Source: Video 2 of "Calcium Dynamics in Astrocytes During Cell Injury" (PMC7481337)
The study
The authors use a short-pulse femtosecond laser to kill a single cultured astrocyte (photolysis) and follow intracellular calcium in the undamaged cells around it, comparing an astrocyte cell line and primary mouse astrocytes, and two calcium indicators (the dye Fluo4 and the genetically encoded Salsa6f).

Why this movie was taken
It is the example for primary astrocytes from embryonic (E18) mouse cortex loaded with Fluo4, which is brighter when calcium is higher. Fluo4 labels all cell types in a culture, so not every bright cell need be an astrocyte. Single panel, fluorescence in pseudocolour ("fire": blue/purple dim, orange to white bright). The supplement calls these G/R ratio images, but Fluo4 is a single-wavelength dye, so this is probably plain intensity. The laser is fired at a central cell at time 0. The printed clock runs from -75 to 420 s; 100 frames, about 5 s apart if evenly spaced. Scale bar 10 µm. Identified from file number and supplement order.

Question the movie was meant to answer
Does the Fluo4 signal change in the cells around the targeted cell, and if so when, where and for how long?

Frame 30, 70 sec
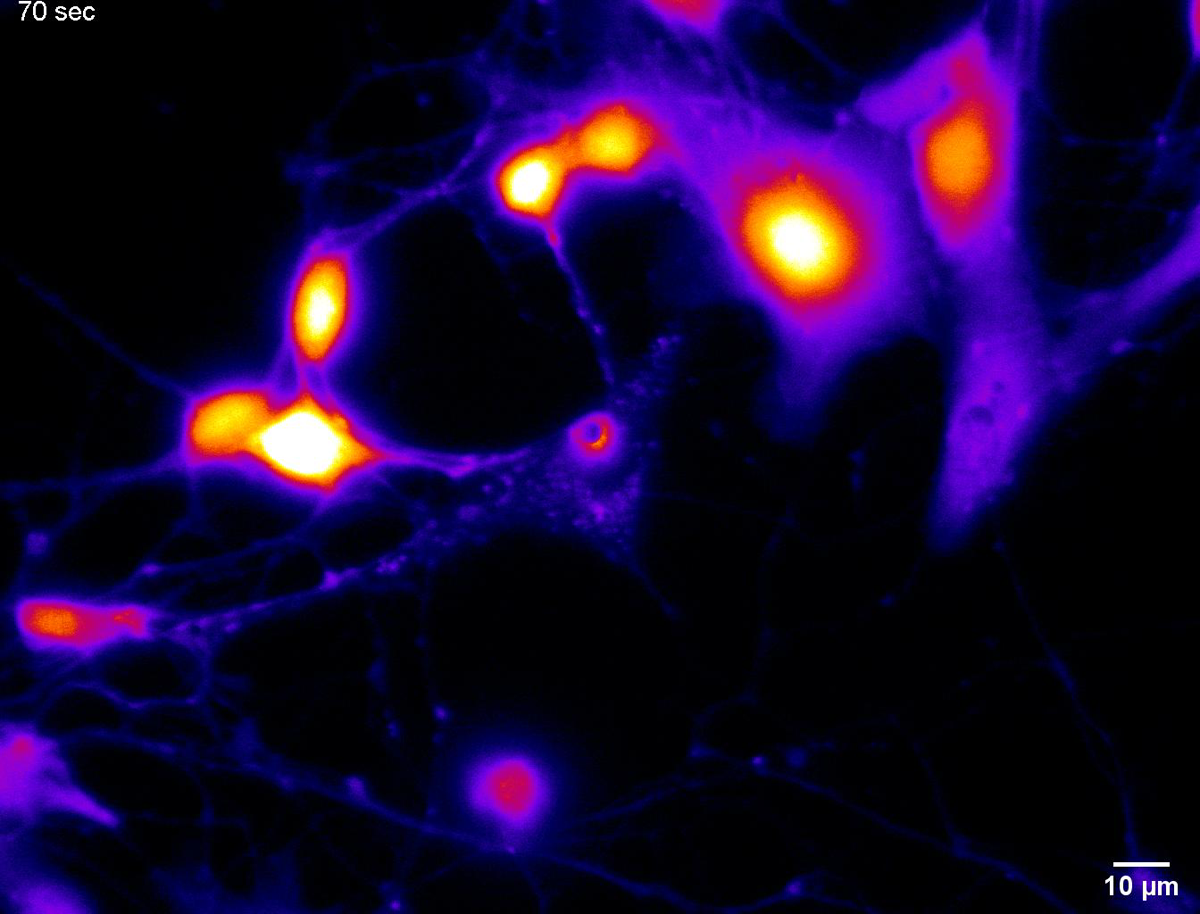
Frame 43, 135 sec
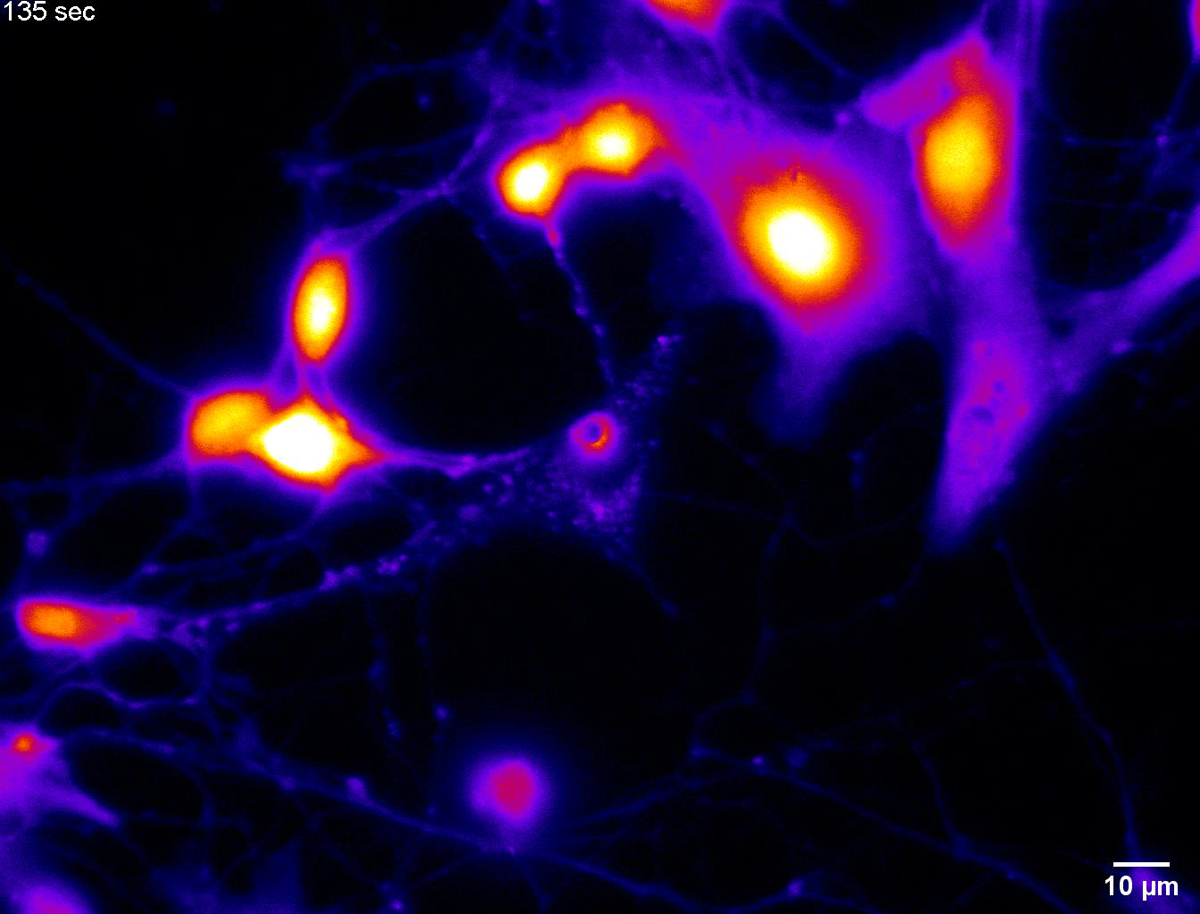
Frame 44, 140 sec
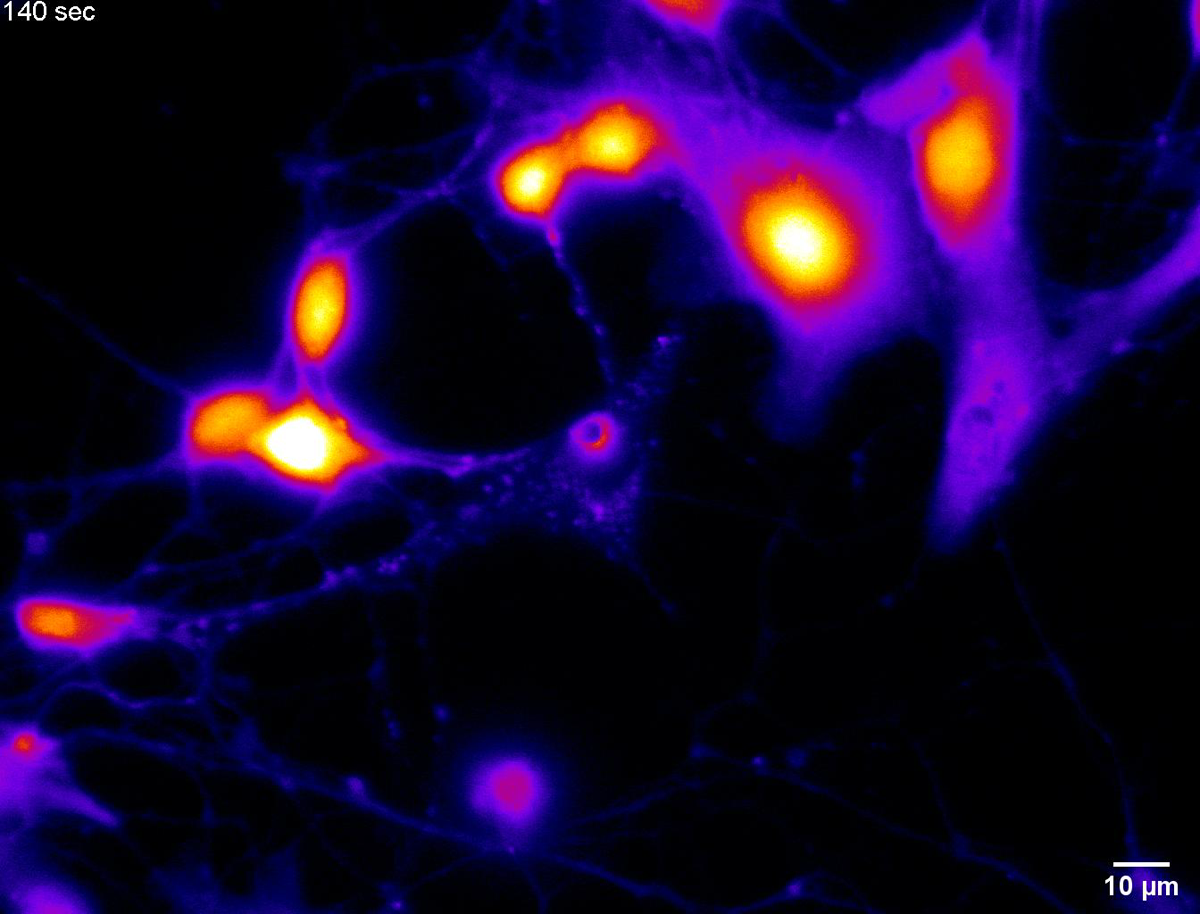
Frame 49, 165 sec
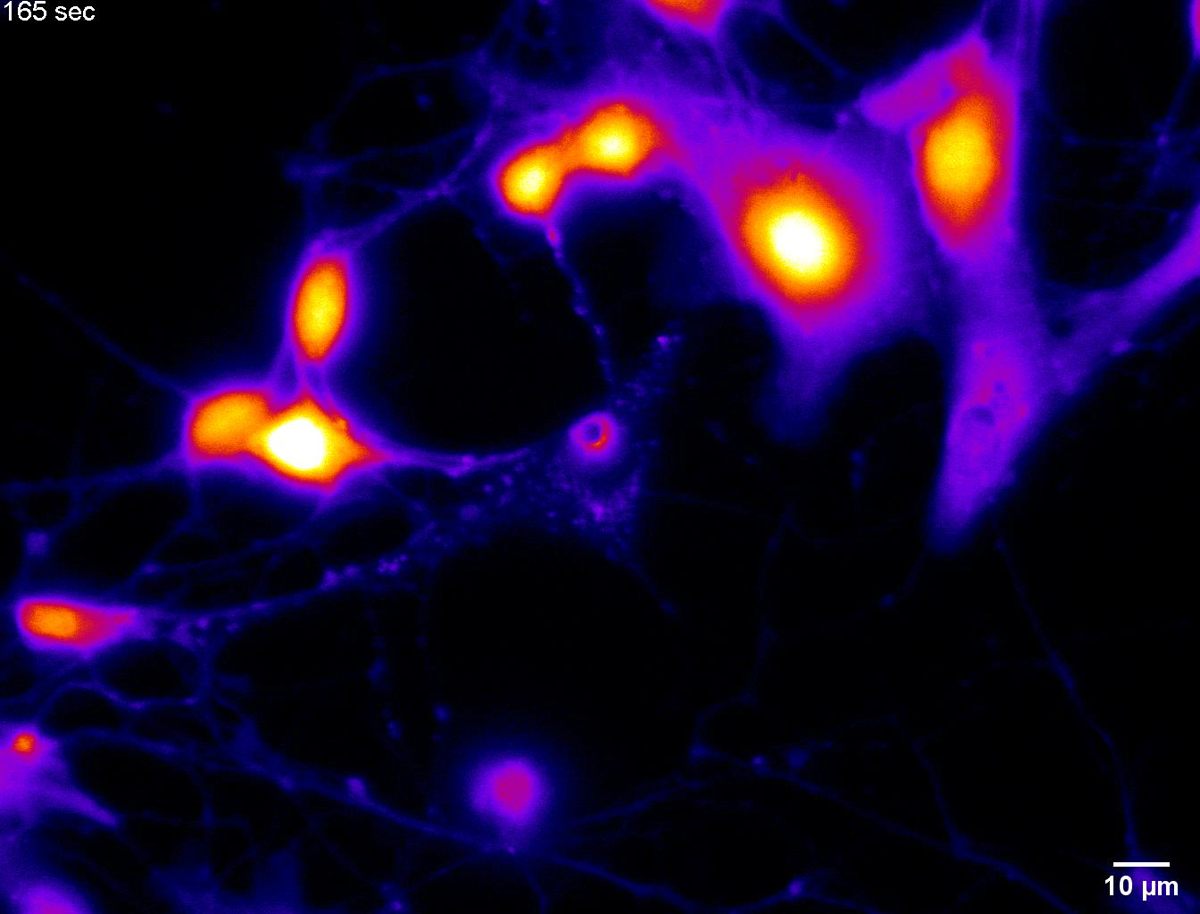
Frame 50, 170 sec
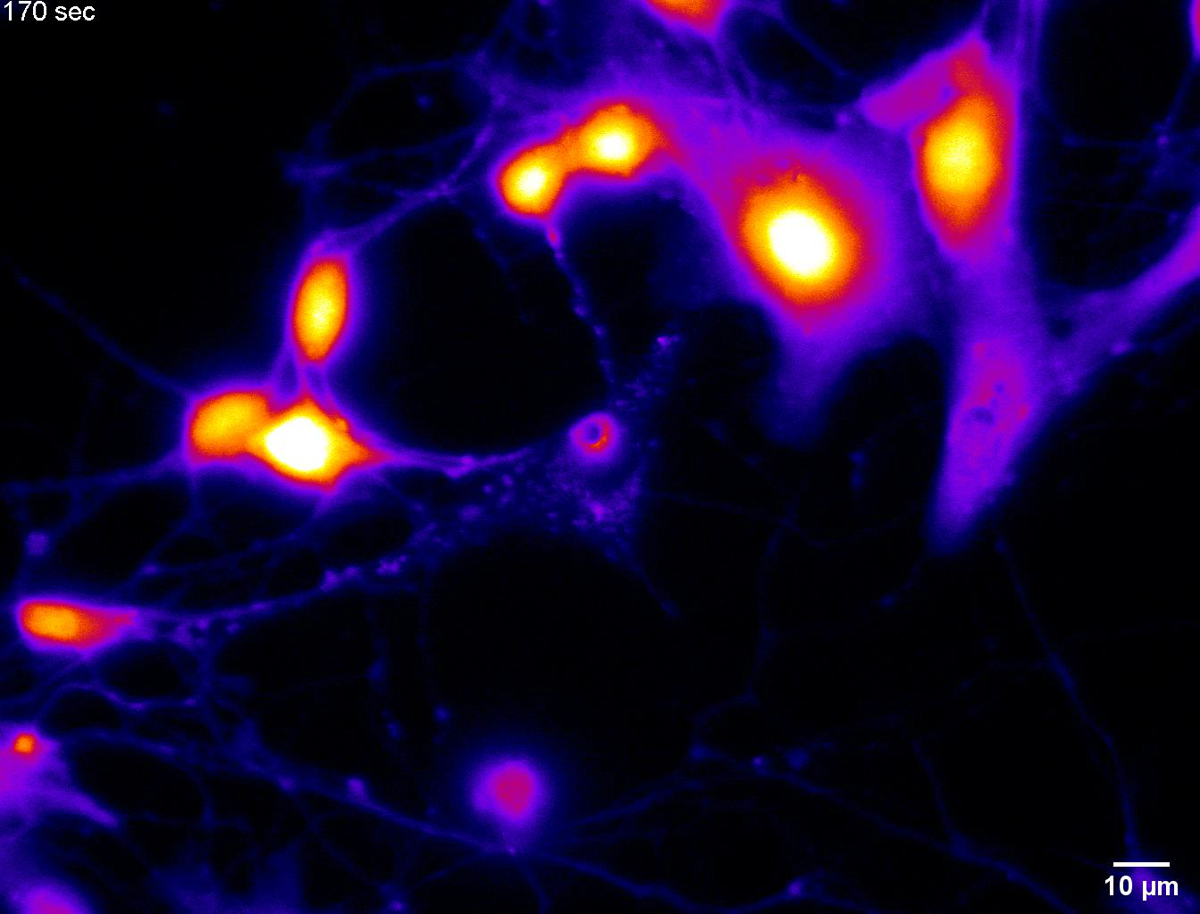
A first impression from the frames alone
Spindle cell shows a delayed second rise at about 75-80 s, during an illumination dip. Seen: the body brightens at 0 s and fades by 70 s. By frame 32 (80 s) it is clearly brighter again, before the whole-field brightness returns at 90 s, and it brightens further by about 120 s and stays high. The return of illumination therefore cannot explain the onset. The notes do not describe this cell. Inference: a neighbour along the dying process may receive a delayed second signal, or start sustained entry once the first peak ends. It looks faster than the slow creep of the flat cells. Judged by eye; coincidental spontaneous activity is possible.

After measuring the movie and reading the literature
Flickering nerve-like cell, not a distinct second response
One nerve-like cell near a laser-killed cell jumps to a higher calcium level at the shot and stays up while flickering; its small extra rise at about 80 seconds is real, but three of the ten other cells measured also rise then, and it cannot be told from the cell's own flicker.

The tests that would decide this cannot be run here: no neuronal marker, no unshot recording, no blockers, and one example. What follows describes one cell in one movie.

The claim was that a spindle cell at the end of the killed cell's process brightened at the shot, faded by 70 s, then showed a delayed second calcium rise during a lamp dip. The dip is real, and so is a rise inside it: the soma goes from 108.8 to 117.9 with no correction needed while the dead cell's grains hold or fall, and gains 11% across the dip. Drift, focus and clipping do not explain it.

It is not a second response after a finished first one. The soma goes from 81 to 109 at the shot, to 126 by 15-30 s, dips only to 114, and is still near 130 at 420 s. The fade belongs to a neighbouring hot spot, helped by the dimming at 70 s. Later peaks at 120, 170, 215 and 275 s resemble it. The 80 s step ranks first in 4-frame windows, which counts for the claim, but is only 1.9 SD and is matched by 7-8% of windows otherwise.

The cell flickers most of the 11 bodies measured, did so before the shot, and shows no relative increase afterwards (p=0.75). The flicker follows a thin fibre beside the target's process for about 40 um, at 5 of 5 points against side controls in the first post-shot stretch, though one point fails later and farther points are inconsistent. A spontaneously active neuron with its own neurite there is my likeliest reading; identity and ownership are inferred.

Evidence against a purely private event: three other bodies also rise 2.6-3.6% inside the dip, and in Video 1, 10 of 11 astrocyte-line cells rise at least 20% late after the shot. I therefore raise the chance of a general slow rise to 25%. These same facts argue against a special signal along the process. The lasting plateau is not special either: 6 of 11 bodies stay at least 1.3 times pre-shot.

The source paper shows the field in Fig 1B and Fluo4 primary traces in Fig 2D, some with notches matching the lamp dips and several with slow late rises; its text mentions slow increases and occasional extra spiking. A follow-up in the astrocyte line shows spontaneous oscillations persisting after a kill.

The rise is confirmed, the fade is not, and the delayed-signal interpretation is not supported. This is one ordinary example of a known kind.

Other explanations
1. General slow late rise after the kill, with flicker on top (about 25%, raised after checking). For: three other bodies rise in the dip; 10 of 11 Ast1 cells rise late in Video 1; the paper describes slow increases. Against: in this movie LE, b1 and bl fall in the dip (-4.3, -2.7, -1.0%); the right cell turns at about 45-50 s and climbs smoothly, unlike the spindle cell.
2. Delayed second signal along the dying process (about 10%). For: a fibre following this cell lies beside that process; the 4-frame step at 80 s is its largest. Against: similar peaks recur; the process-side hot spot and process end fit a simple decay; three other bodies rise too. Untested: no blockers or repeats, and attachment was never shown.
3. Artefact (about 5%). Against: rise inside the dip, no soma clipping, little drift, weak correlation with other bodies.

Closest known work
Nearest: PMC7481337 (opened, source): same experiment, immediate rise, slow late increases, spontaneous transients, some extra spiking. Left over: one neuron-like cell with flicker that follows a fibre beside the killed cell's process.
PMC9364045 (opened): Ast1 cells after single-cell photolysis keep spontaneous oscillations, rarer and smaller; same assay, astrocyte line, no neurons.
PMC7771078 (opened, passages): Fluo-4, single-cell laser kill; sustained rise in cardiomyocytes, transient in fibroblasts; a cell-type contrast in another tissue.
PMC6274492 (opened, passages): single-neuron ablation lowers network activity; no matching delayed rise in passages read.
PMC6984807, PMC5927416 (not opened, abstracts only): laser damage in neuronal cultures; phagocytosis of laser-killed cells.

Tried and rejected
Lamp return as cause: rejected. Focus or drift: rejected. Soma peak that fades before a second rise: rejected. Shot-induced increase in flicker: not found, p=0.75. My earlier saturation tests used a 250 or 254 threshold that the 248 ceiling can never reach, so they were invalid; redone in a check: soma clean, b2, b3, b4, big clipped in this window, right clipped late. A check reported the 80 s step at a wrong index; redone in a check. Fibre length narrowed from 65 to about 40 um. A small spot in the left-edge cell climbs from about 80 to 120 at 100-165 s; outside this finding, not pursued.

